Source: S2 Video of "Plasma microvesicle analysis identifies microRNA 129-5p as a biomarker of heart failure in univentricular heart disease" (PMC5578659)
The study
The authors isolate microvesicles, small membrane vesicles released by cells, from the blood of children aged 1 month to 7 years with univentricular (single-ventricle) heart disease, with or without clinical heart failure. They measure selected microRNAs carried in these vesicles and ask whether any could serve as a marker of heart failure.

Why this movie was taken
It is part of the basic description of the vesicle preparation. Vesicles were precipitated from 100 µl of patient plasma with ExoQuick reagent, and the pellet was resuspended in 20 µl nuclease-free water and viewed in a NanoSight LM10 nanoparticle tracking instrument. No cells are filmed, and no fluorescent marker is mentioned; particles show as points of light on a dark background. Single panel, greyscale, described as real time and representative. A companion movie shows standard 100 nm polystyrene beads for size comparison. Frame interval and scale are not given, and no clock or scale bar is visible in the frames supplied. The patient's heart failure score is not stated.

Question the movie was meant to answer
What particles are present in the preparation from patient plasma, and what do their number, apparent size and motion look like?

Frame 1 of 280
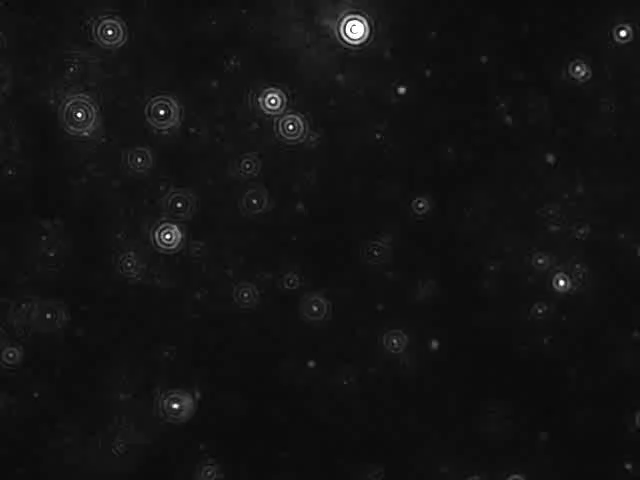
The system is the population of submicron particles that cells release into a child's blood, here precipitated from plasma and suspended in water. Platelets, blood cells, endothelium and, to a lesser extent, heart muscle are known to shed membrane vesicles, by budding from the plasma membrane or by releasing internally formed exosomes. The lipid bilayer protects cargo such as microRNA from plasma RNases, which is why the authors look there for a heart failure marker. The precipitation is not selective: ExoQuick also brings down protein and a small proportion of free microRNA [PMC7457927], and plasma lipoproteins of similar size outnumber vesicles [PMC10366660], so many points here may not be vesicles.

Each particle scatters the light and should be jostled by water molecules, with smaller ones diffusing faster; the movie will probe that motion. At this moment the particles are mostly dispersed as separate points: a few dozen are distinct, with many fainter ones between them. Their scattering varies widely, from one saturated particle to barely detectable specks. That alone does not show a mixed population, because the uniform 100 nm beads of the companion movie look at least as varied; depth and position in the light matter besides size and composition. The brightest may be large vesicles or aggregates. The concentric rings are diffraction from particles out of focus, so they show neither membranes nor true diameter. A single frame cannot reveal motion, identity or cell of origin.

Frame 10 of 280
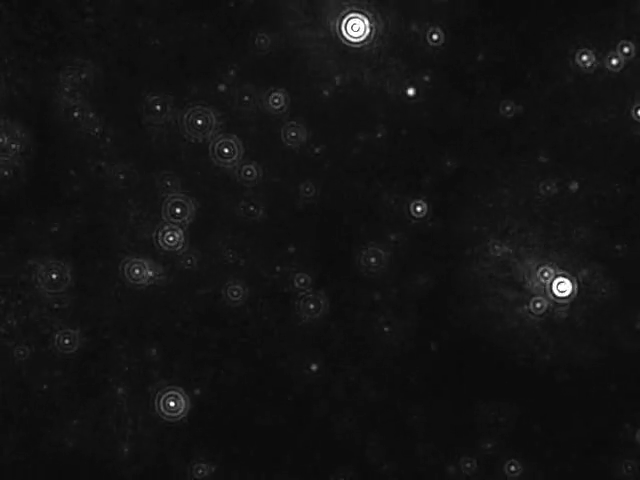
The particles are behaving as independent bodies jostled by water molecules. Neighbours that can be followed shift by small, differing amounts in different directions, so diffusion dominates over any bulk flow in this short interval. The brightest particle barely moves, as expected if it is large, since diffusion slows as hydrodynamic diameter grows. Many faint ones cannot be matched securely between frames, so their faster motion is not yet shown.

Particles also come and go from the illuminated, focused layer, probably by diffusing in depth. A particle near the right side brightens to saturation, dims, then saturates again while hardly moving sideways. Growth could not reverse like that; depth changes or tumbling of an irregular clump are likelier. Scattering in any single frame is therefore a weak guide to size. Its two close companions stay resolved as separate points, so their proximity is not evidence of fusion or aggregation.

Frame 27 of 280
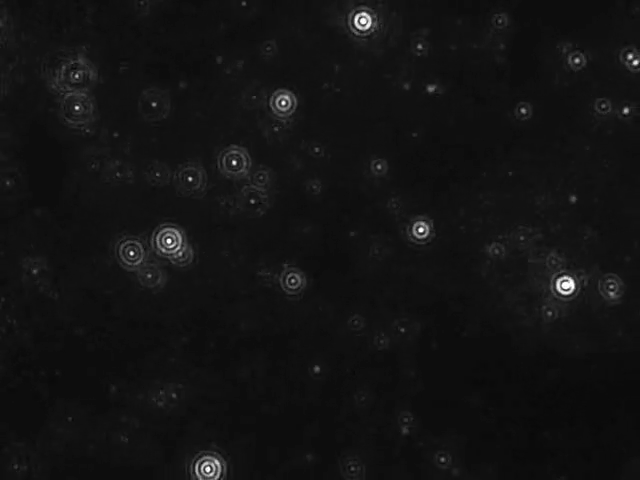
The suspended particles keep diffusing, and the layer in view exchanges its members while staying about as populated. One bright particle low on the left dims, recovers, then is nearly lost at its old position, while another at the lower edge strengthens; movement in depth explains both better than any release or breakdown of vesicles. Particles that can be followed shift by different amounts in no shared direction, so steady flow is still not evident.

The two brightest particles again barely move, consistent with large vesicles or clumps. However, one dim particle below the centre also stays almost in place, so weak scattering does not guarantee small size or fast diffusion; it may be a larger, weakly scattering body, or stuck to the chamber.

Companions of the bright right-hand particle fade, reappear and change spacing. That argues against stable attachment, although I cannot be sure the returning points are the same particles.

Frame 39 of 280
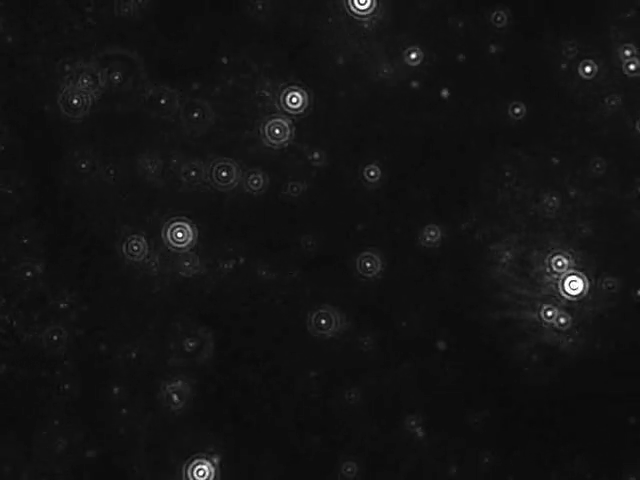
The suspended particles keep diffusing, and size alone clearly does not set how far each wanders. The bright particle near the top, almost stationary until now, moves stepwise to the upper edge, while the right-hand one shifts only slightly sideways. That corrects my earlier reading that the brightest particles hardly move. Others go in different directions, so bulk flow is still not evident.

Scattering swings faster than position. On the left, the brightest member of a cluster repeatedly strengthens and fades nearly in place while its neighbour changes less. Below it, another flares up from a faint spot and is almost lost again by the end. Where ring spacing stays similar through such swings, depth alone explains less; tumbling irregular clumps, or interference between close scatterers, are plausible.

Beside the right-hand particle, three companions are now distinct. They probably entered focus or scatter more strongly, as faint points were already there; neither vesicle release nor aggregation is needed.

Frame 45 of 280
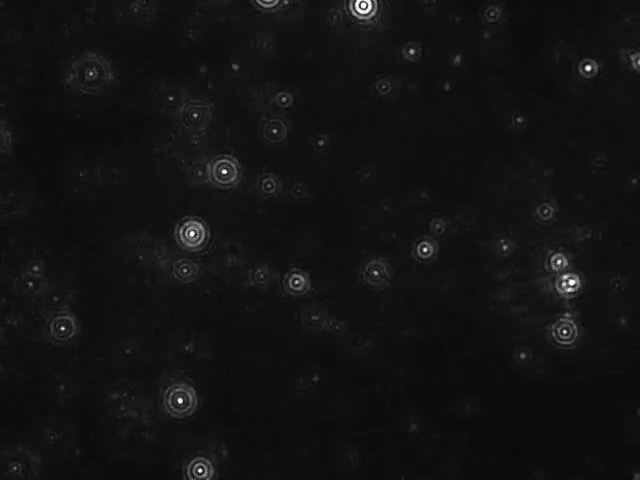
The brightest right-hand particle now looks more like a compound body than one large vesicle. It dims to a single compact point, saturates again for two frames, then resolves into two or three bright points within one set of rings, moving little meanwhile. A tumbling clump of vesicles or co-precipitated plasma material would give such swings, through interference between its parts. A separate particle drifting across it in depth could too, so this is not evidence of a vesicle breaking up.

Left of it, two nearly overlapping particles gradually move apart while the lower one flares and partly fades, so they were probably never bound. The two companions below the clump fade, and the single particle there at the end lies lower and may be a newcomer.

Elsewhere, particles strengthen and weaken at different moments, and shifts share no direction. Exchange in depth and diffusion continue; counting bright points in one frame would misjudge vesicle number.

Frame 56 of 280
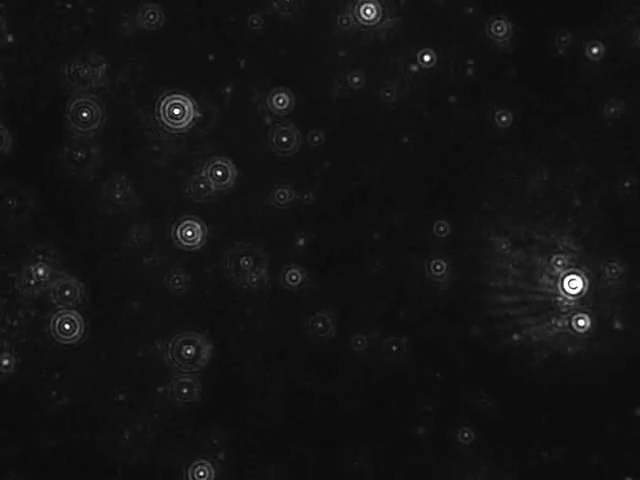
The suspended particles keep diffusing independently, and the right-hand scatterer now makes its widest swing yet. It contracts to one compact point, fades almost to nothing, then returns in the same place and ends brighter than before, throwing a fan of stray light to one side. Full recovery weakens any idea of rupture or loss of contents. A tumbling clump of vesicles or plasma protein still fits, as does movement in depth, but the glare hides dim neighbours, so vesicle counts there are unreliable.

Below it, a compact particle appears beside the older ringed one and persists while the ringed one fades, so this is replacement, not transformation. At upper left, another particle becomes one of the brightest within about two frames, probably by entering the illuminated layer or reorienting.

A particle left of the clump flares and fades beside a steady neighbour, which argues against flickering illumination. Two bright particles at lower left scarcely move sideways; they may be large, or stuck to the chamber.

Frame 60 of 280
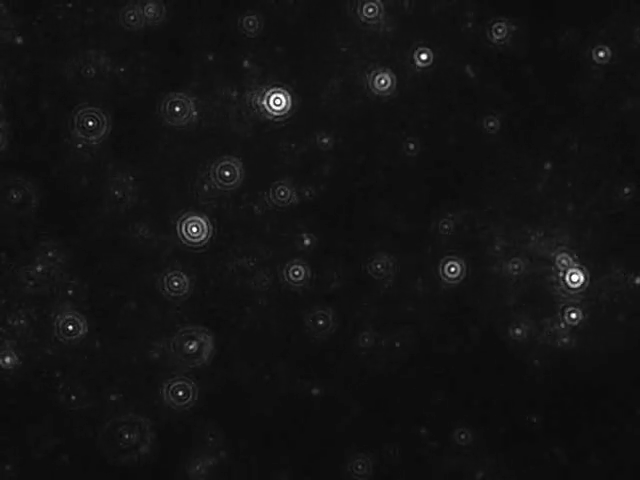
The suspended particles keep diffusing independently, but the upper-left one that had just become very bright loses most of its scattering within one frame and stays dim, nearly in place. Its ring spacing changes little, so reorientation or interference with a close scatterer now looks likelier than simple entry into the layer; a faint point at its edge may be such a partner, attached or passing. Neighbours strengthen as it weakens, and a particle at the lower edge fades, recovers, then almost vanishes, so shared dimming of the illumination or vesicle rupture explains this poorly.

Slower changes fit movement in depth better: a faint particle in the upper middle strengthens frame by frame while shifting slightly. Another, right of centre, moves sideways as it brightens, but other displacements differ in direction, so no steady flow is evident.

The right-hand scatterer weakens, saturates once more, then dims enough to expose companions. Vesicle counts there depend strongly on the moment chosen.

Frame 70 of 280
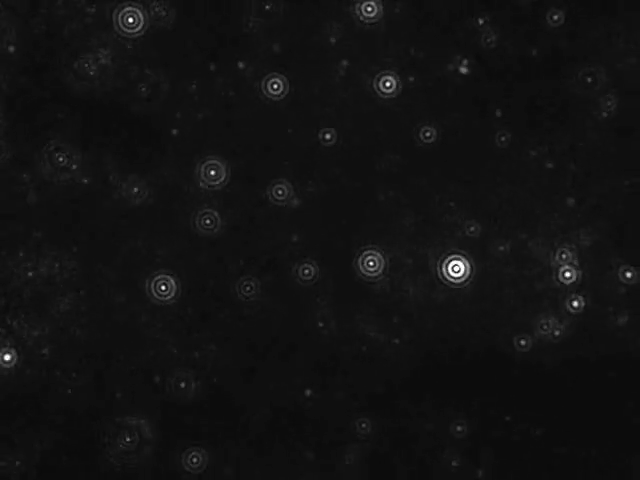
The suspended particles keep diffusing independently. Two bright neighbours left of centre shift sideways in opposite directions while the particle beside them stays almost in place, which argues against steady flow.

The set of strong scatterers has turned over. The brightest upper-middle particle weakens over several frames, whereas one right of centre nearly vanishes, recovers, then saturates, moving little. A second particle in the upper middle dims and recovers at the same moment, but nearby bright ones stay strong, so the illumination did not simply dip. Depth excursions, or tumbling of irregular vesicles or clumps, could cause this; brief flares, such as one at the lower edge, also occur.

A compact particle near the top holds its position, then shifts upward and fades from view, probably leaving the layer.

The right-hand scatterer almost disappears and twice saturates again, further weakening any idea of permanent rupture. No fusion or vesicle breakdown is evident, and brightness remains a poor proxy for size.

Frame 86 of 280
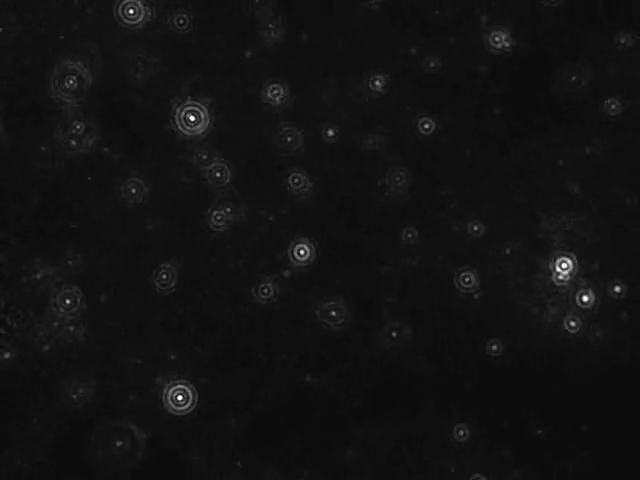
The suspended particles keep diffusing, and several swing in scattering far faster than they wander. The one right of centre falls from saturation to nearly nothing, flares, vanishes and partly returns close to the same place; one below the right-hand scatterer flares and almost disappears likewise. Diffusion is equally strong in every direction, so depth excursions this abrupt should bring comparable sideways steps, unless the lit layer is very thin or uneven. Tumbling clumps, or interference between close scatterers, therefore look likelier than I first argued; a round, uniform vesicle should scatter alike however it turns.

The right-hand scatterer fits a pair: two points overlap, then separate again as their relative direction changes. A rotating doublet could do this, but so could two unbound neighbours, so aggregation is not proven.

Two weak particles on the left become the brightest there, the lower one having been faintly visible at the start. The bright set turns over without visible vesicle formation or rupture, and no shared drift appears.

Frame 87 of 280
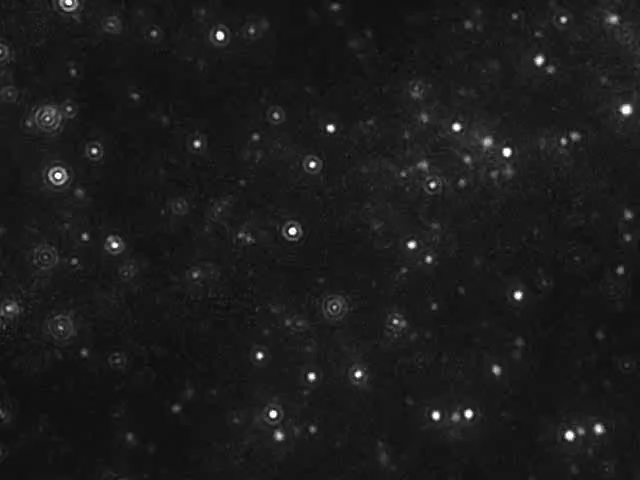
A different set of suspended particles is now in view. Diffusion cannot have done this: none of the earlier particles, including the right-hand compound scatterer and its companions, can be matched after a single frame, although they had been wandering only slightly. The background also rises by about half, so this is an edit to another recording or field, probably with different focus or camera settings. It is neither vesicle loss nor release, and the fate of the presumed clump stays unresolved.

Scattering again varies widely, with a few strong scatterers among many weak ones. About 80 points are distinct, against about 30 just before, and more are compact, especially on the right, while ringed ones persist on the left, so focus probably differs across the layer. Sharper focus or higher gain alone would reveal more weak vesicles, so the apparent gain in number is not evidence of higher concentration, nor do compact points mean smaller vesicles. Two groups near the lower right each hold two bright particles with a fainter one between; only shared motion would suggest attachment.

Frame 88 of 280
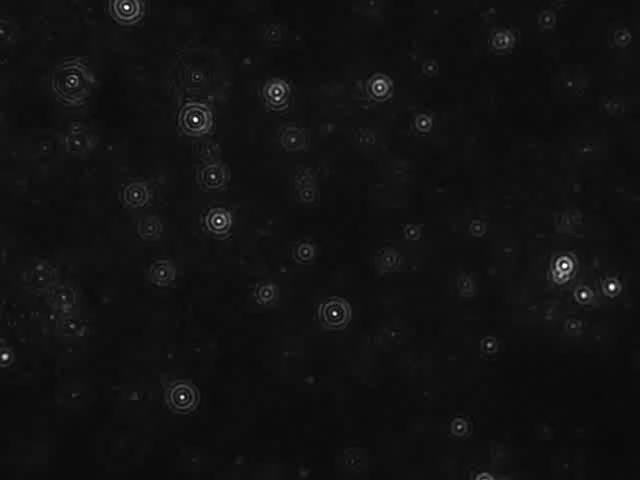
The particles of frame 86 are back, so frame 87 was a single stray frame of another field and the sample itself did not change. The right-hand overlapping pair with its compact companions, the strong scatterer at lower left and the bright particles of the upper middle all lie close to where they were. Those that can be matched have moved about as far as diffusion carries them in two frames elsewhere, so the stray frame probably replaced one frame of this recording. It lasted too briefly to test whether its own grouped particles moved together.

The fall from about 80 distinct points back to about 30 is therefore only the edit, not depletion, dissolution or aggregation. The compound scatterer on the right persists across the gap, still as a strong point overlapping a weaker one, so it has neither broken up nor dispersed; a doublet and two vesicles overlapping in depth both remain possible. A second close pair, in the upper middle, is equally ambiguous; only shared motion would tell. The particles otherwise remain mostly dispersed.

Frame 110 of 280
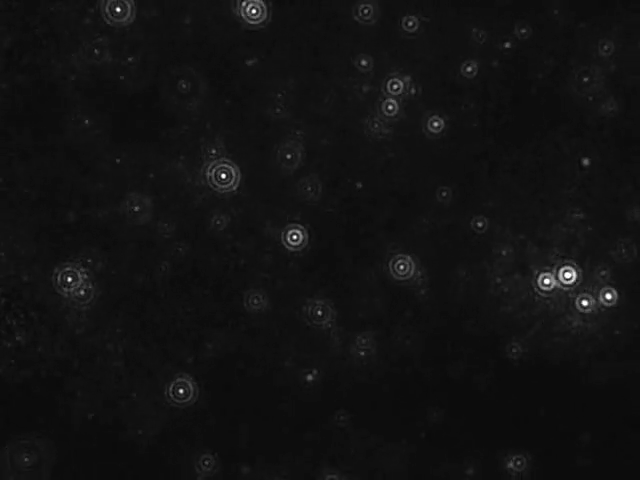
The suspended particles go on diffusing as independent bodies in the field that was interrupted at frame 87, and no further cut is apparent. The right-hand group gives the clearest result. Its overlapping pair rejoins, seems to collapse to one point, saturates, and ends as two strong scatterers with separate rings, wider apart than at the start. A rigid doublet would keep its true spacing, though tilt can shorten it in view, so I now favour unbound vesicles or clumps crossing in depth over the tumbling clump I suggested earlier. I cannot exclude a newcomer replacing one member. The two companions beside them also close up, then part slightly, so they are probably not attached either.

The lower-left particle barely wanders while it brightens and then weakens, consistent with a large or wall-bound body. Elsewhere, a bright particle enters at the top as one below it fades; vesicle release or rupture is not needed. A weak, ringless one drifts slowly sideways on the right, again showing that dim does not mean fast.

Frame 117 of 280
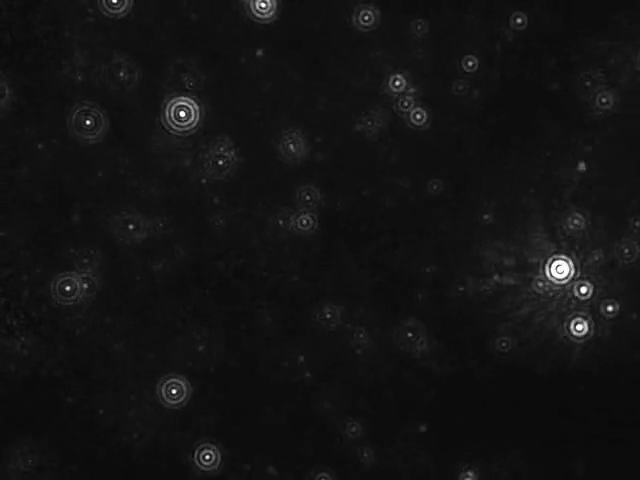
The suspended particles keep diffusing independently, and the right-hand pair now scatters as two separate bodies. The upper-right member brightens, collapses to a faint ringed spot while its partner stays strong, then recovers and ends saturated as the partner nearly vanishes. Their axis tilts but their spacing stays similar, so my preference for unbound bodies was too firm: a loosely joined pair remains possible. Their companions also swing around each other while moving apart, however, so turning alone does not prove attachment.

Below them a particle appears, saturates within about two frames, drops to a compact point, saturates again two frames later and ends strong after a further dip, barely moving sideways. Repeated recovery rules out rupture as the cause of its dimming. A stray-light fan accompanies that flare too, so glare marks any strong scatterer, not a particular clump.

At upper left, the former brightest particle fades as one above it strengthens to saturation, and another appears suddenly farther left. Exchange in depth or changing orientation probably explains this; vesicle release is not needed. In the upper middle, three particles converge into a row, but shared motion is not yet shown.

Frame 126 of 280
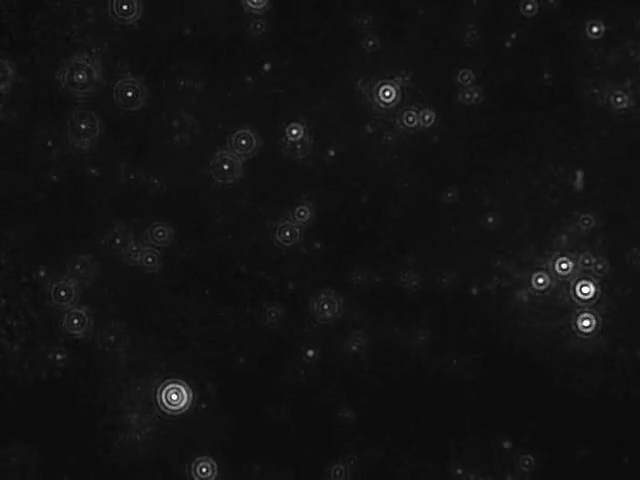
The suspended particles keep diffusing as individuals, and the right-hand group shows how one strong scatterer can hide others. When its saturated member dims, two faint points beside it become visible. Its partner recovers, briefly saturates, then weakens. Glare may have exaggerated that partner's earlier near-loss, but its later swing is its own. The two keep roughly the same spacing while their axis tilts, so a loosely joined doublet remains possible, as do two large, slow neighbours. Of the two companions below, one stays bright while the other is gone by mid-interval, further evidence against attachment.

In the upper middle the row of three breaks up: one particle strengthens, while two bright points below overlap and then separate side by side. The row was probably chance alignment, not a chain of aggregated vesicles.

At upper left the brightest particle fades almost in place as its neighbour saturates, then weakens too. The lower-left particle brightens without wandering, loses about three quarters of its scattering for a single frame, and recovers fully in the next. Depth or orientation changes could explain these; vesicle rupture is not needed.

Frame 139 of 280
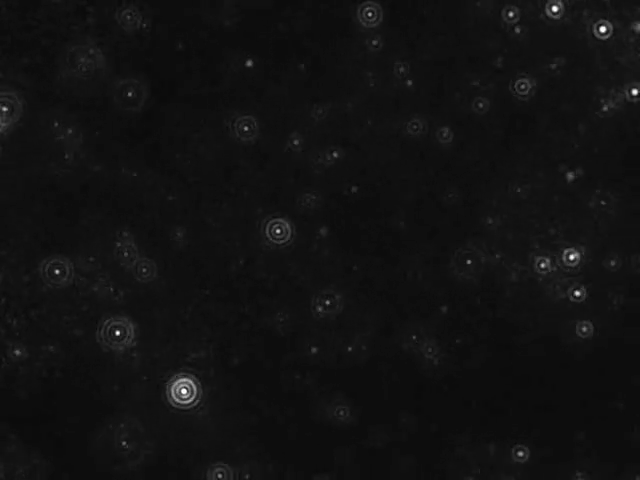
The suspended particles keep diffusing independently, and the strong lower-left one now shifts slightly, stepwise and mostly sideways, while its scattering repeatedly drops to between a quarter and a half and recovers. The shift weakens my earlier suggestion that it is stuck to the chamber; a large, slowly diffusing vesicle or clump fits better. Elsewhere displacements differ in direction, so shared flow is still not evident.

The four strong scatterers on the right keep roughly the same arrangement while each swings separately: one saturates as its neighbour disappears, the lowest vanishes and returns, and all end weaker. Depth or orientation changes fit this better than rupture, since losses reverse.

Above them, a weak ringless body changes from elongated to compact to lobed, hardly moving. It could be an irregular clump turning, though several small particles overlapping, or motion during exposure, would look similar.

In the upper middle the brightest particle fades within about three frames, while the pair beneath it parts, then keeps its wider spacing. Any firm attachment at their original separation is therefore unlikely, if they are the same two.

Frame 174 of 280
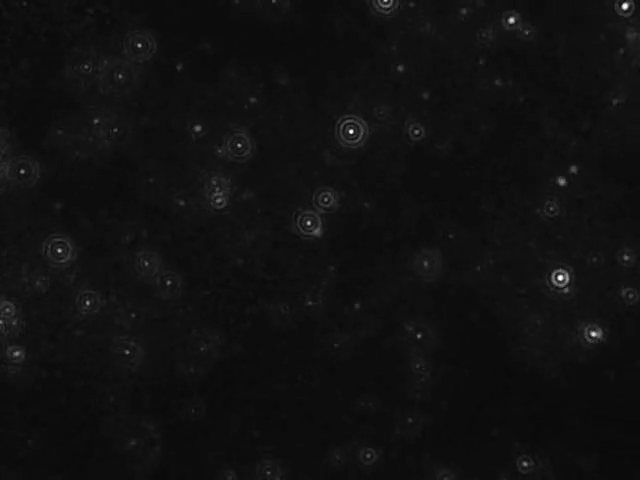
The suspended particles keep diffusing independently, and loose groupings now come apart. The four strong scatterers on the right, joined for a time by a fifth, lose their shared arrangement and end as two well-separated bright particles. That favours unbound neighbours, although some members may have been replaced. Above them, the weak ringless body hardly moves overall, turns compact and elongated again, and ends as two distinct points. Overlapping small particles therefore look likelier than the single turning clump I suggested earlier.

The strong lower-left particle is lost in an uneven way while shifting only slightly: it weakens, recovers, falls to about an eighth by frame 146, regains more than half by 149, and is faint by 155. Slow exit from the layer alone would not give such reversals; reorientation or interference on top of a move in depth fits better, and vesicle breakdown is not shown. A strong scatterer appears farther left, then weakens.

Near the top right, two bright neighbours approach, overlap by about frame 163 and stay close to the end; they may have met, or merely cross in depth. The bright particle beside them wanders to the top edge without dimming much, while others move in different directions, so steady flow remains unsupported.

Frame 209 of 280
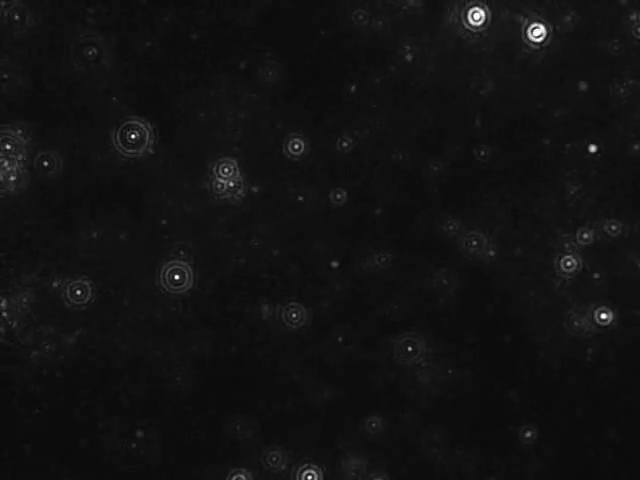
The preparation probably contains some aggregates as well as separate particles, and the group left of centre is the best candidate so far. Its points stay together for the whole interval while neighbours come and go, and its interior changes from a column to one bright centre, then to several points, and ends as a triangle. The group as a whole creeps toward the top of the field by about as much as an average particle wanders in that time, so it is not held in place. A tumbling or flexible clump of vesicles or plasma protein fits, so my last note's emphasis on groupings coming apart does not apply to all of them. The points may be interference within one irregular body, so they do not count its vesicles, and chance overlap with replacement remains possible.

By contrast, two overlapping scatterers at lower left become prominent and both nearly vanish within about six frames, probably leaving the lit layer or reorienting. At the top, one particle saturates early and stays visible. Its neighbour resolves into two close points whose axis turns between frames 182 and 199, then saturates at 202 and again at the end; a rotating doublet is possible. The lower right-hand particle wanders slowly while staying visible, consistent with a large vesicle or clump.

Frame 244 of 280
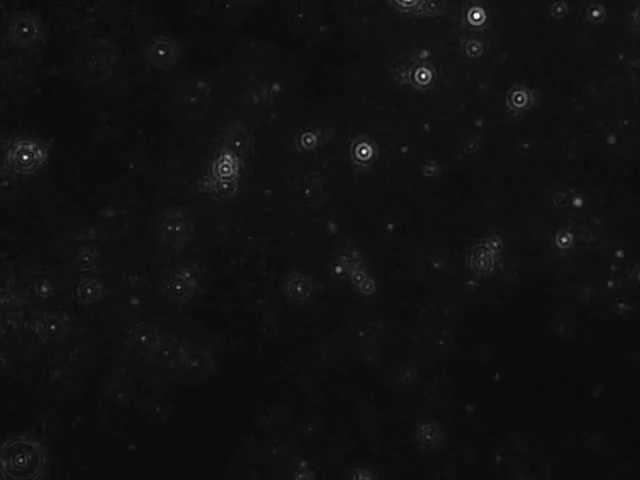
The group left of centre survives a second interval as a candidate aggregate of vesicles or plasma protein, its interior rearranging from a triangle to a column, an oblique cluster, a bright point with weaker ones below, and a column again. It shifts by only about two typical single-frame steps, where a free particle would average about six, so it may be large and slow. It is not fixed, however: since frame 174 it has crept about seven such steps, nearly what an average particle covers. Adhesion to the chamber is therefore not supported, and a slow tumbling clump or several particles overlapping by chance both remain possible.

Other particles keep diffusing and turning over. Two strong scatterers at lower left disappear within about six frames; one near the old position flares later and largely fades, as either a return or a newcomer. On the right, one saturates, stays strong for roughly 17 frames, then drops quickly while moving little, so depth or orientation fits better than rupture.

At the end an oblique row of points near the centre and a speckled body to its right become prominent within about six frames. These may be clumps entering the layer, but an earlier row proved temporary, so new aggregation is not shown.

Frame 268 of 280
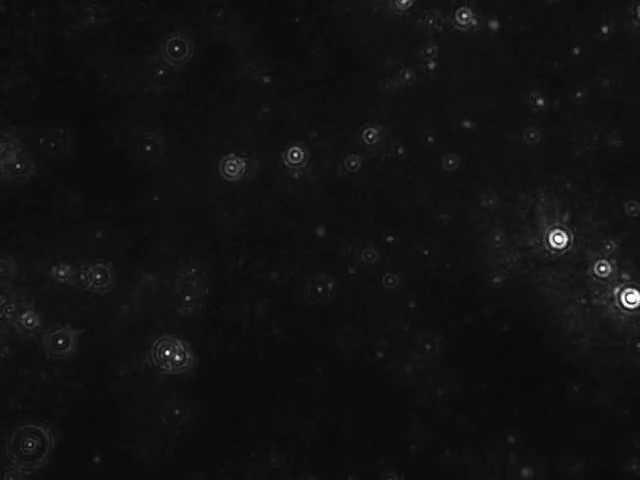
The suspended particles keep diffusing independently, and the group left of centre, my best candidate for an aggregate, simplifies. Its lower points fade over about 20 frames, leaving mainly one ringed scatterer close to the old position. Several unbound particles passing around a slow one would now explain it about as well as a clump, although a clump turning to another orientation remains possible.

The oblique row near the centre disperses within about four frames, so it was probably chance alignment. The speckled body to its right fades, returns in altered forms and is lost again, consistent with an irregular clump or several overlapping vesicles moving in depth.

At lower left, two strong scatterers approach and end overlapping, but one is lost from view meanwhile; neither fusion nor binding is shown. On the right, one particle saturates, collapses and saturates again almost in place, again arguing against rupture, while two strong scatterers appear toward the edge.

